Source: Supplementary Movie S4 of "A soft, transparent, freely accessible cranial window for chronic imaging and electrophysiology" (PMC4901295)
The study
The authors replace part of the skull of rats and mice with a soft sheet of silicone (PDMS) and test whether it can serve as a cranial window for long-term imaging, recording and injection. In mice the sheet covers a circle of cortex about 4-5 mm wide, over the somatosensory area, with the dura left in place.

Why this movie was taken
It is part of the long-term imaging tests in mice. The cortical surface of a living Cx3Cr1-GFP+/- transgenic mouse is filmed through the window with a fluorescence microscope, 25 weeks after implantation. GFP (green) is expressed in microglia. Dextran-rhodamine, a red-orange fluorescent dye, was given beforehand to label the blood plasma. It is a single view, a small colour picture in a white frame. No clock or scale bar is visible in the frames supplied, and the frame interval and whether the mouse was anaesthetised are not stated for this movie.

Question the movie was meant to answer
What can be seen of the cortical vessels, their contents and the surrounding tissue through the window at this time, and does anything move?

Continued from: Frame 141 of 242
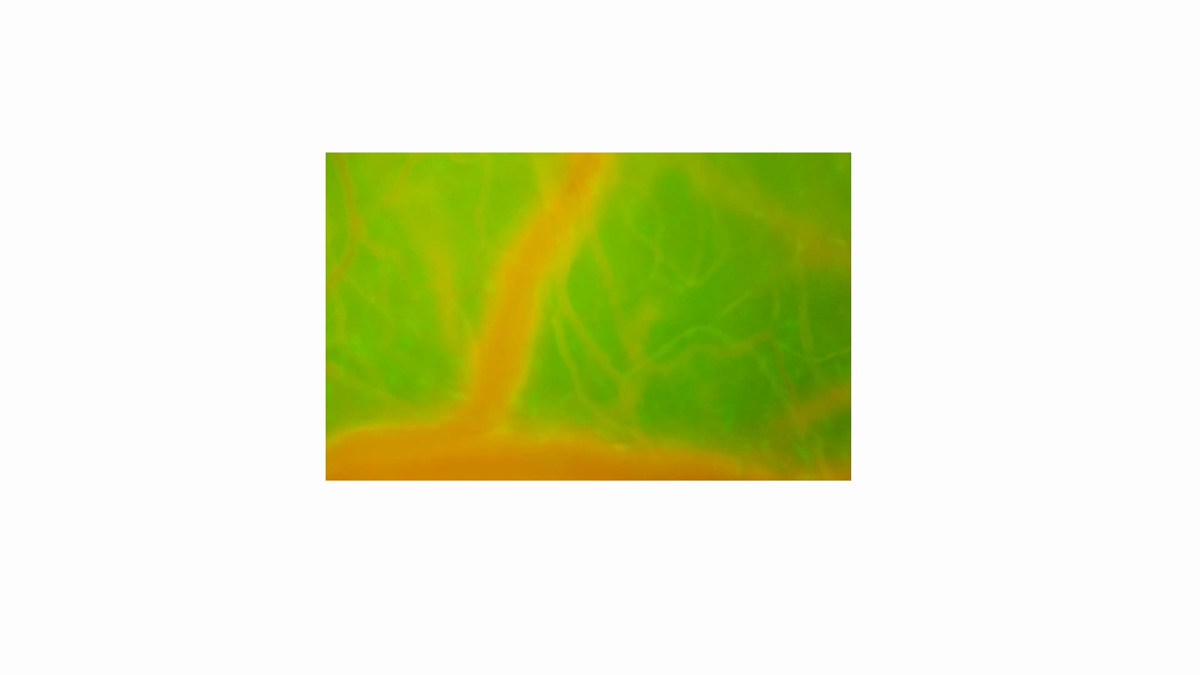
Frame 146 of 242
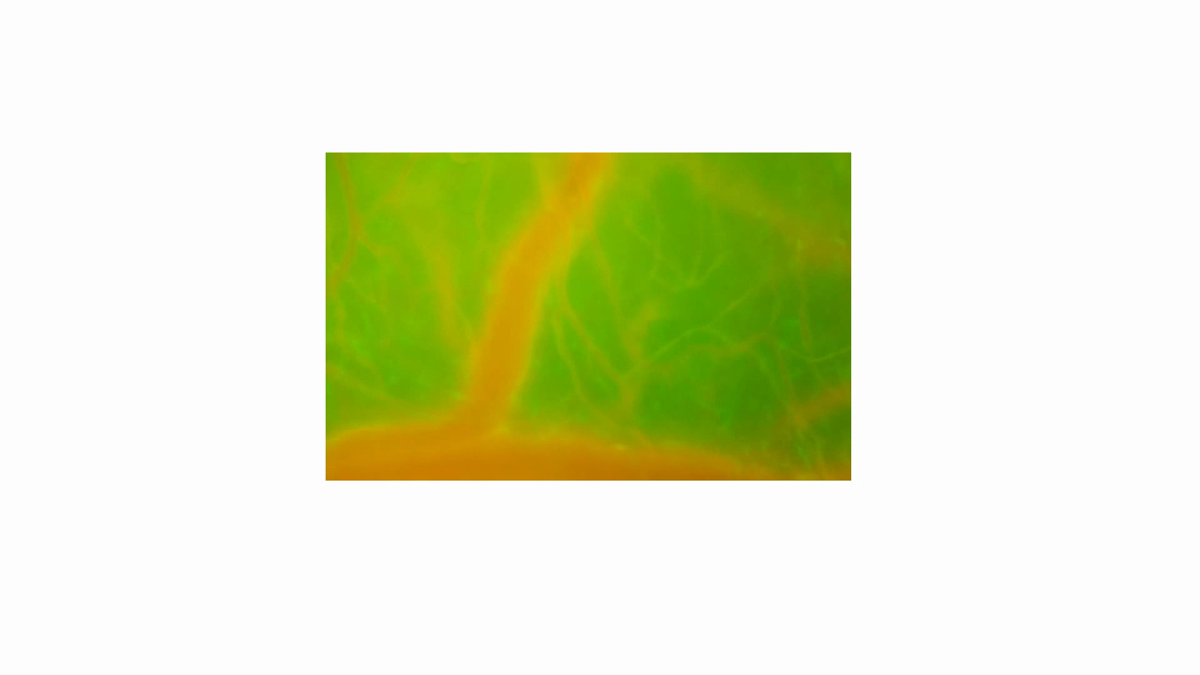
The red-cell-rich column now rounds the bend and runs along the lower vessel toward the junction beside the thick branch. The lower vessel dims section by section as the column passes, while the arch beside it shows no matching front. The contrast between these two vessels is therefore partly a difference in what flows through them. A shift in focus would not send a dim front from one end of a vessel to the other.

Meanwhile, a short plasma stretch moves along the slender vessel near the darker edge in its usual direction. The rising fine vessel and the limbs of the V vary too little and too irregularly to show a plasma gap.

The GFP-like spots and the spot at the trunk's edge stay in place without a clear change in brightness, fitting resident or adherent cells. The trunk and branch keep their calibre, and no dye spreads locally into the tissue. Flow in the lower vessel is now visible directly.

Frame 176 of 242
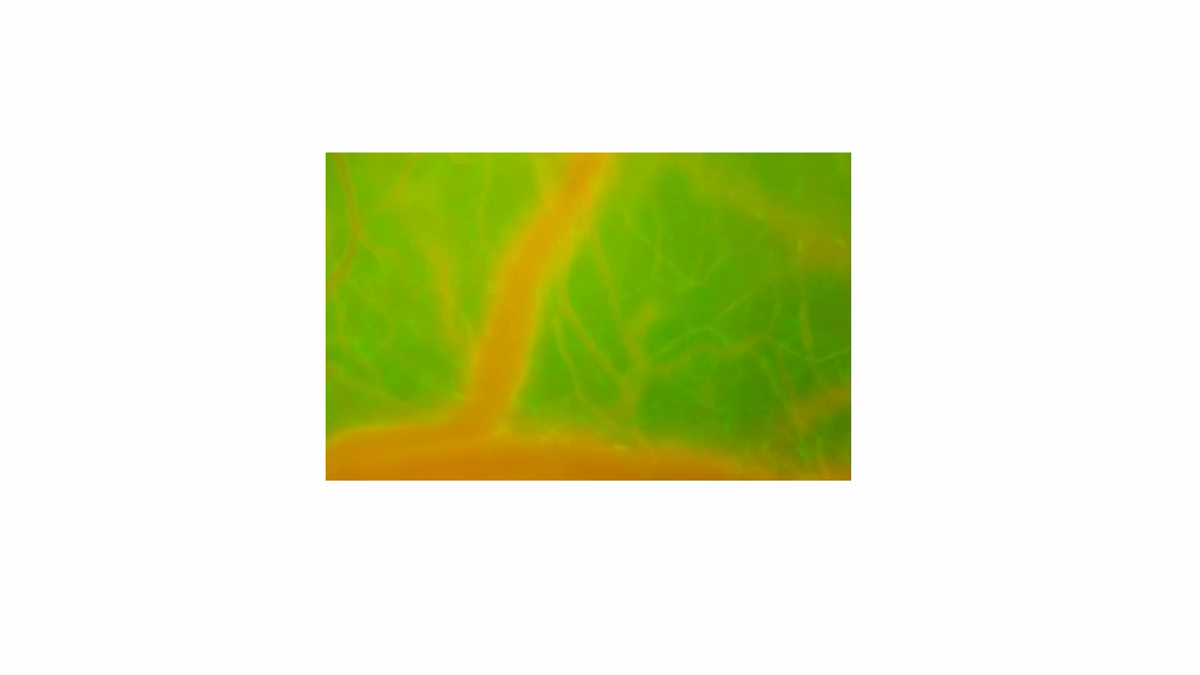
A second strong pair of columns sweeps through the slender vessel near the darker edge. A bright, plasma-rich column enters beside the broad blurred vessel and runs past the GFP-like spots toward the trunk side of the darker edge, with a dim, red-cell-rich column close behind. The boundary again advances about 0.4 branch widths per frame. By the end the vessel has returned to its usual look, and a further short plasma stretch is moving along it.

The V carries the same bright and then dim sequence, down its middle limb, round the point and up the limb nearer the branch. Matching timing in two separate paths makes a shared supply more likely than independent local events. The bright column is too long for a single leukocyte.

A separate dim column follows the earlier one through the lower vessel, from the darker edge toward the junction beside the branch, while the arch changes little. The GFP-like spots do not travel with any of these columns. The trunk and branch hold their calibre, the trunk-edge spot stays put, and no local dye leak appears.

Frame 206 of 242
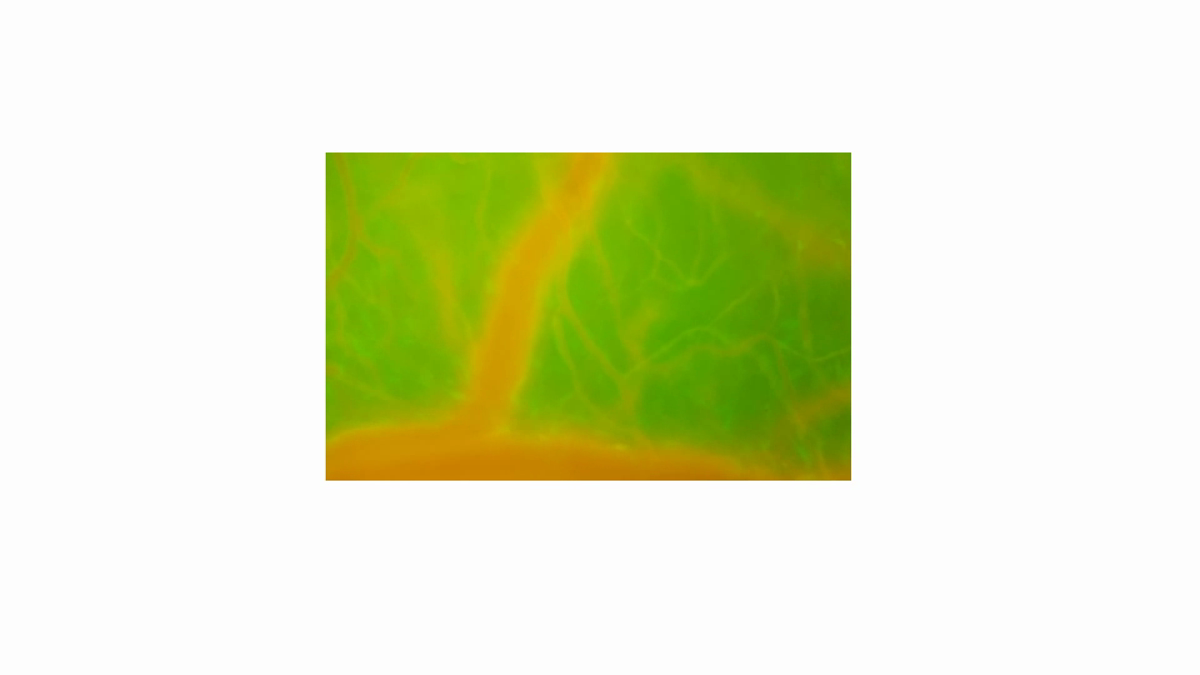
The slender vessel near the darker edge carries a weaker set of columns, then settles. The short plasma stretch already under way leaves, a bright column follows, and a dim, red-cell-rich one clears behind it, all past the GFP-like spots in the usual direction. The V shows the matching sequence, and a compact bright stretch then rounds its point. This one is short enough to be either a plasma gap or a GFP-positive leukocyte carried in the blood.

On the other side of the branch, several bright and dim stretches move through the winding vessels early in the interval. Later the fine vessels look evenly mixed. As the interval ends, short plasma stretches appear in the slender vessel and in a short vessel running beside it, so the quiet spell did not mean lost perfusion.

The arch and the bright point of the V remain fixed, and the GFP-like spots do not travel. The trunk and branch keep their calibre, the trunk-edge spot stays put, and no new local dye leak appears.

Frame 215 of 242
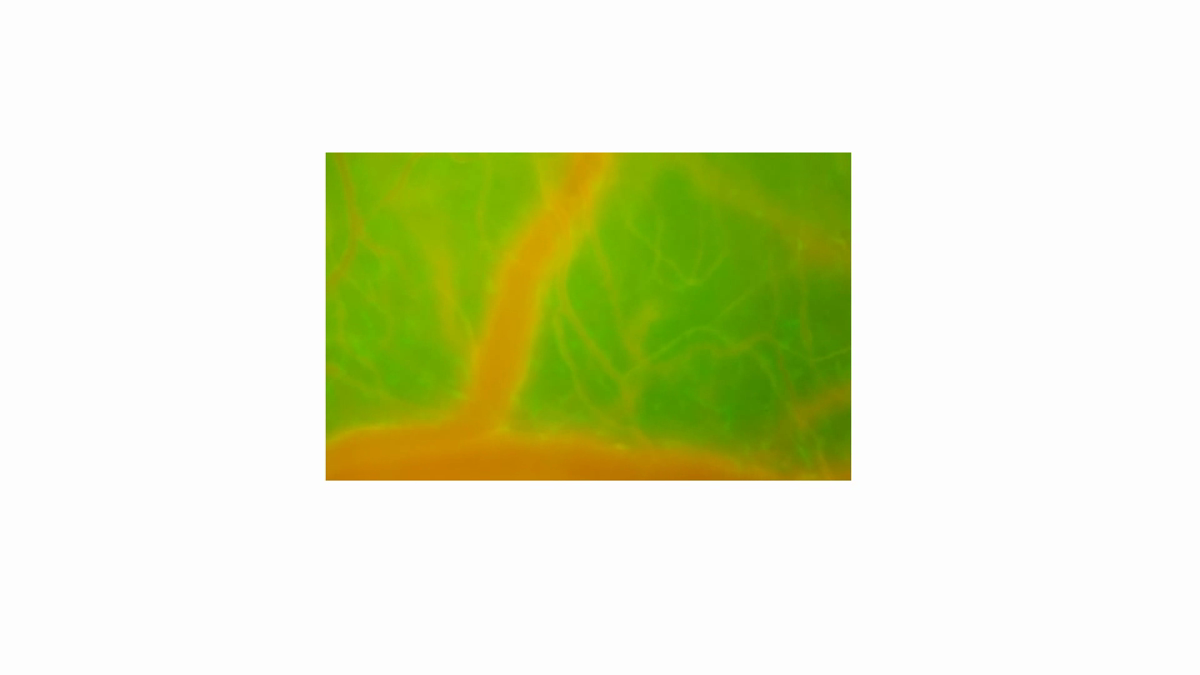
A compact plasma stretch shows how the fine vessels near the darker edge connect. It runs down the short vessel beside the slender one, reaches the bend of the lower vessel and turns into it toward the junction beside the thick branch. The lower vessel therefore gathers blood from more than one small vessel, as a venule does, although a single short stretch is limited evidence. It is bright and short enough that a GFP-positive leukocyte is also possible.

After it passes, no strong column crosses the view. The slender vessel stays close to its usual filling, with no renewed dim phase, so its earlier swings in red-cell content are not repeated here. The arch, the thin loop and the V keep their paths and vary only within noise.

The GFP-like spots and the trunk-edge spot stay put, the trunk and branch keep their calibre, and no local dye leak appears.

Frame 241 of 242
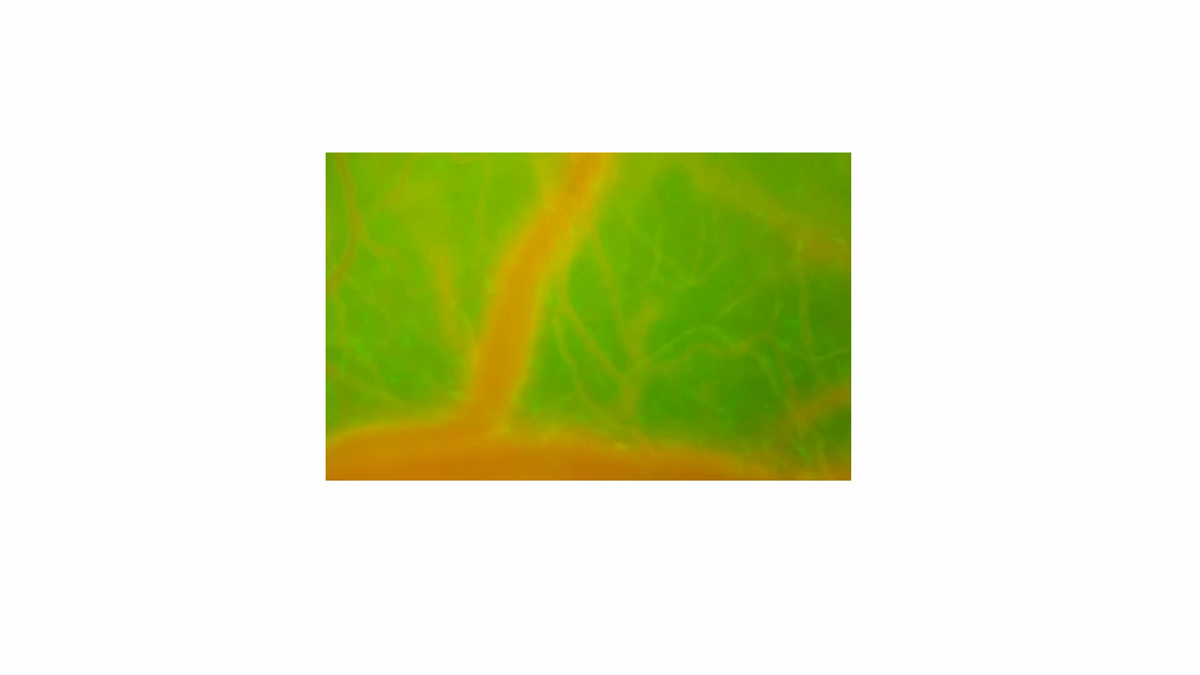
The cortical network ends the movie open and flowing. Short plasma stretches still move: one runs along the slender vessel near the darker edge in its usual direction, and others pass through the winding vessels on the other side of the branch and away from the trunk. A bright stretch followed by a dim one also crosses a vessel beside the branch. No long column like the earlier ones returns, so red cells are more evenly spread through the slender vessel and the V than before.

Over the whole movie, the trunk and branch keep nearly constant calibre and the trunk-edge spot stays put. Illumination slowly rises toward the darker tissue and falls on the other side, which could hide a weak, widespread leak, but no local dye spread appears, so there is no sign of altered tone or sudden barrier failure. The GFP-like spots stay in place, fitting resident macrophages or microglia without resolved processes. Moving fronts show flow and its direction in several fine vessels. Only relative speeds can be given, and flow within the trunk and branch is not resolved.

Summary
The cortex under the window is supplied by pial arteries and drained by veins, with capillaries between them and dural vessels above. Dextran-rhodamine fills the plasma and red cells exclude it, so flow should appear as shifting bright and dim stretches. Cx3cr1-GFP marks microglia, macrophages and some circulating monocytes.

From frame 1 to 241 the wide trunk and thick branch, probably veins, keep their calibre and the fine vessels keep their paths, while blood moves through them. In the slender vessel near the darker edge, plasma-rich and red-cell-rich columns alternate, most strongly at frames 31-47, 52-70, 77-93, 150-167 and 180-193, always in the same direction and at about 0.4 branch widths per frame. The V carries matching columns. A dim column crosses the lower vessel toward the junction beside the branch at frames 136-147, and another at 161-169. No local dye leak appears, although slowly drifting illumination could hide a weak one. The frame interval is unstated, so speeds per second cannot be given.

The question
Yes, blood moves. The window shows open, plasma-filled vessels at 25 weeks, and travelling fronts show flow and its direction in several fine vessels. The clearest are the boundaries between plasma and red cells in the slender vessel at frames 81-87 and 154-159. On the other side of the branch, a stretch runs to the trunk-branch corner at frames 1-5, which suggests drainage into a vein, and others run away from the trunk at 5-9, 42-46 and 72-76.

Individual red cells are not resolved, and flow inside the wide trunk and branch cannot be seen because overlapping cells average out. GFP-like spots are visible in the tissue and none clearly migrates. Without resolved processes, microglia cannot be told from macrophages.

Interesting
First, the slender vessel and the V receive alternating columns at nearly the same time, so they probably share a parent vessel. Red cells are known to be shared unequally where cortical vessels divide (PMC6750893), and this could produce the columns, as could brief obstruction upstream. I am confident of the shared timing but not of its cause. Imaging the parent vessel with fast line scans and labelled red cells would test it.

Second, a bright spot stays at the trunk's edge from frame 1 to 241, and other GFP-like spots cluster near the darker edge. They could be perivascular or meningeal macrophages, or microglia gathered locally. I am fairly sure that they stay put, but unsure of their identity, or that the clustering is more than better focus. Depth-resolved imaging, then staining for CD206 and P2RY12, could separate these cell types.

Third, the fine vessels are winding, and neighbours carry blood in different directions. Some could be dural vessels, or new ones formed after implantation. This is a guess, since normal vessels can also wind. Depth stacks of the same site from implantation to 25 weeks would test it.

